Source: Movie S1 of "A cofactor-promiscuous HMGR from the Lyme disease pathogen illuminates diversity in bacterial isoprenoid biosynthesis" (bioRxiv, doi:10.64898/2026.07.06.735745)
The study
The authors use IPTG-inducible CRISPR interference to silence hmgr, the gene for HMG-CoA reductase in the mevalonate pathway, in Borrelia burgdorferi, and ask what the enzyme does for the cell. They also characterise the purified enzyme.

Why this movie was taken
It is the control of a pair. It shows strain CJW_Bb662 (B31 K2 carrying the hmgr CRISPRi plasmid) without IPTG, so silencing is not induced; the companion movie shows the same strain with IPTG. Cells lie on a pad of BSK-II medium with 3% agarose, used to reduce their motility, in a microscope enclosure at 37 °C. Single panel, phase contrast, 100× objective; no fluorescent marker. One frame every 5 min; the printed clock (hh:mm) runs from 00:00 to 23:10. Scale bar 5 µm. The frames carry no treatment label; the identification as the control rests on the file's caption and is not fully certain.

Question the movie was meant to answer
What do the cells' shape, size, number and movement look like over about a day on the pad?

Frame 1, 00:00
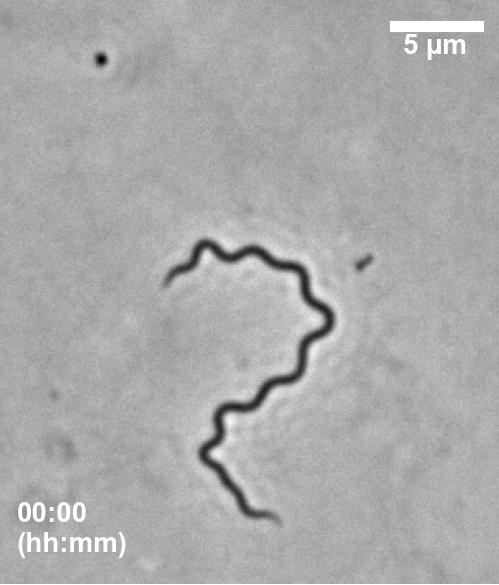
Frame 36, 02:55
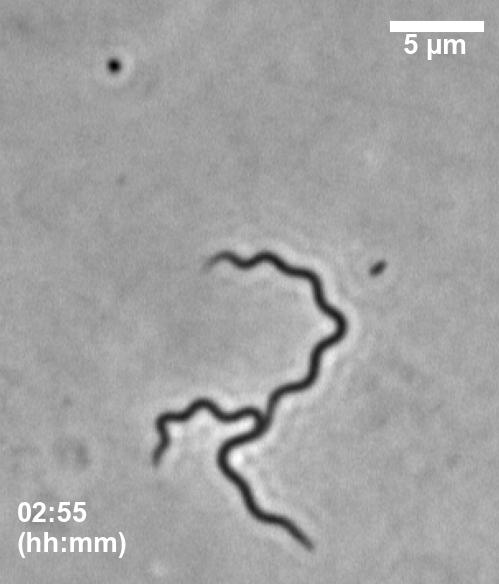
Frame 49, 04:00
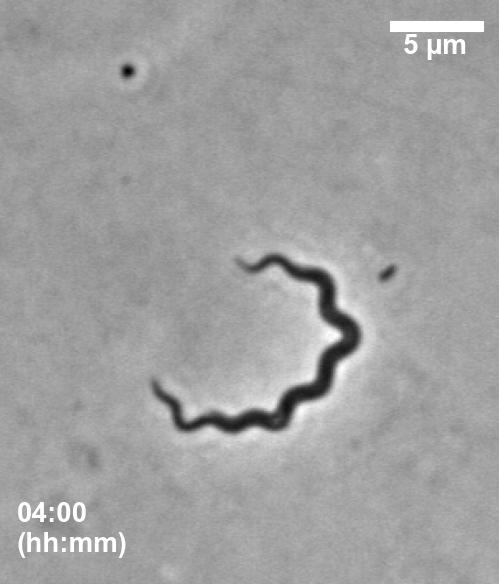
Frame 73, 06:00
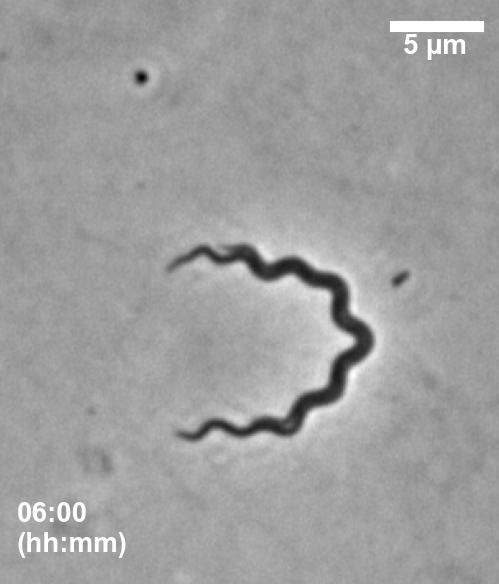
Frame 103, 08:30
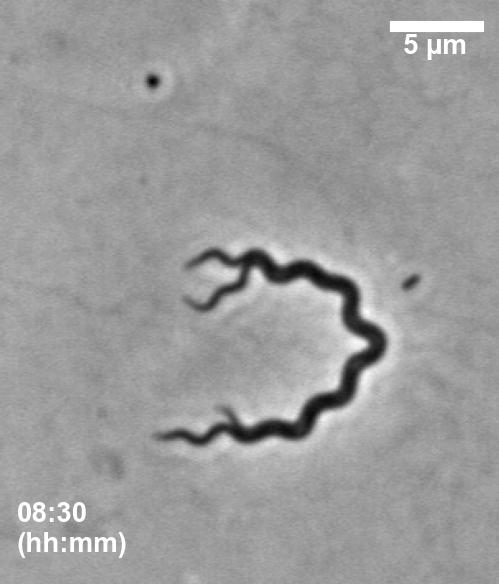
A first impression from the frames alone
Empty paths seem to keep their shape and are re-entered hours later. Seen: the tall hump near the founder's upper pole (00:00-00:35) is left empty when the pole withdraws (01:15), yet a body shows the same hump in the same place at 03:15. The small loop is present at 09:15-11:00, opens into a free tip at 11:15, re-forms at 11:55, is absent at 12:35-13:30, and is back in the same place at 13:55-16:00. Inference: something outside the cell stores the route, such as a groove cut in the agarose or a film of shed membrane or protein. The stored shape copies individual body waves. A spirochete reusing its own tunnel, with relatives fitting into it, could explain the in-register bundles without adhesion. Wave memory inside the body, or an unresolved strand left in place, is the alternative.

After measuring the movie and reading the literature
Lyme spirochetes re-enter an empty wavy path
In one movie on a stiff agarose pad, Lyme disease bacteria left a wavy side path empty in every frame for over two hours, then slid back into it bend for bend, which suggests that something outside the cell holds the route.

A spirochete lies on 3% agarose, slides back and forth along its own line, divides, and its descendants pack into that line. The first reader suggested that emptied stretches keep their shape and are re-entered hours later.

First, what went against it. Neither of the reader's two examples holds as stated. The hump is refilled repeatedly, with vacancies of minutes and a loose fit. The loop has two limbs; when called absent, its lower limb was full and its upper shortcut was empty for nearly two hours. Across the movie, 74% of newly entered length falls on earlier paths against 37% for rotated copies, but for places empty an hour or more the figure is 27%, hardly above mirrored copies at 24%. Empty paths leave no measurable phase signal, and the founder's lower leg is abandoned.

What does hold. After drift correction the occupied line is fixed: waves of frame 8 are in place 16 h later, and in the first 2.5 h the tip moves over up to 5 µm while the central body stays within about 0.13 µm of the line. The body follows a stationary shape.

One side branch supports re-entry. It was visited in 18 sampled frames between 00:40 and 09:05, and 16 of 18 visits agree to 14-80 nm, against 417 nm for a mirrored wave; wave position does not depend on tip reach. The branch is at background in every frame of two vacancies of over two hours. After one, the next visitor matched the last to 41 nm over 4 µm. After the other, the first visitor, frame 39, missed the old inner stretch by up to 0.78 µm, and frame 41 regained it. Frame 41 then ran on the outer stretch laid by frame 39, and frame 110 joined the track from a root about 0.6 µm off. These two cases are the main evidence against simple regrowth from a fixed root.

So an external route on this branch is likely (0.8). A cell-made groove is the simplest inference, but its material, its maker and the identity of re-entering cells are untested. This is one branch in one field, sampled every 5 min; the companion movie barely tests it.

The source paper does not mention it in the parts read. Furrow-following is known in Myxococcus and Pseudomonas; the gelatin study of B. burgdorferi could not be opened. Imaging dextran or nanobeads in vacated branches, at several agarose stiffnesses, would decide.

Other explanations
1. Wave stored in the body: against, slope 0.01-0.03 and fixed central waves during sliding. About 5%.
2. Regrowth of the same wave from a root whose phase is fixed by the occupied bundle, with no memory in the empty part: this could explain most of the 16 matching visits, because they share a root. Against it stand only two displaced-root cases (frames 39/41 and 110) and tips that take other routes. About 13%.
3. Unresolved strand left in place: no sampled frame of the two vacancies shows it. About 1% for the branch; it does apply in part to the reader's loop. Brief visits between 5-min frames cannot be excluded and would shorten the true vacancy.
4. Soft route already in the gel: not excluded. About 20%.
5. Shed film or slime: not seen, not excluded. About 12%.
6. Registration error: ~0.3 px, far below the 417 nm mirror mismatch. About 1%.

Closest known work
Nearest opened: PMC4881031 (passages read). Myxococcus xanthus between coverslip and gellan forges furrows, seen as phase-bright trails and by profilometry, and follows them. Same: a persistent physical track guides later movement. Differs: not a spirochete, pili or gliding, collective traffic, furrow measured directly; here no furrow is measured.
PMC5253354 (passages read): Pseudomonas furrow networks, and following of microfabricated furrows. Same principle, no body-wave copying.
PMC7434897 (passages read): Leptospira moves back and forth at an agar border. Same: spirochete probing a gel by reversal; no re-entry of an empty path in the passages read.
PMC5318424 (passages read): review; B. burgdorferi motility in 3% gelatin is heterogeneous, citing Harman 2012 (PMC3286914), which could not be opened and is the likeliest missed precedent.
PMC2237901 (abstract opening only): B. burgdorferi moving back and forth across a platelet.
Left as new: a spirochete re-occupying an emptied track with each wave in place, in one branch of one movie.

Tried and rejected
Hump as a two-hour vacancy: rejected. Loop absent at 12:35-13:30: rejected, only the shortcut limb is empty. Optical trail: none on the branch before or after use; on the founder's lower leg centre minus flank is +0.9 ± 1.3 in frames 45-199 and +1.9 ± 1.8 later, within the variation along the path. Bulk reuse as proof of long memory: rejected beyond about 60 min. Shift analysis against frame 110: misleading, since frame 110 has a displaced root; redone against frames 91/92/95. A third speck as drift reference failed. Assigning visits to individual cells: not possible in the bundle.

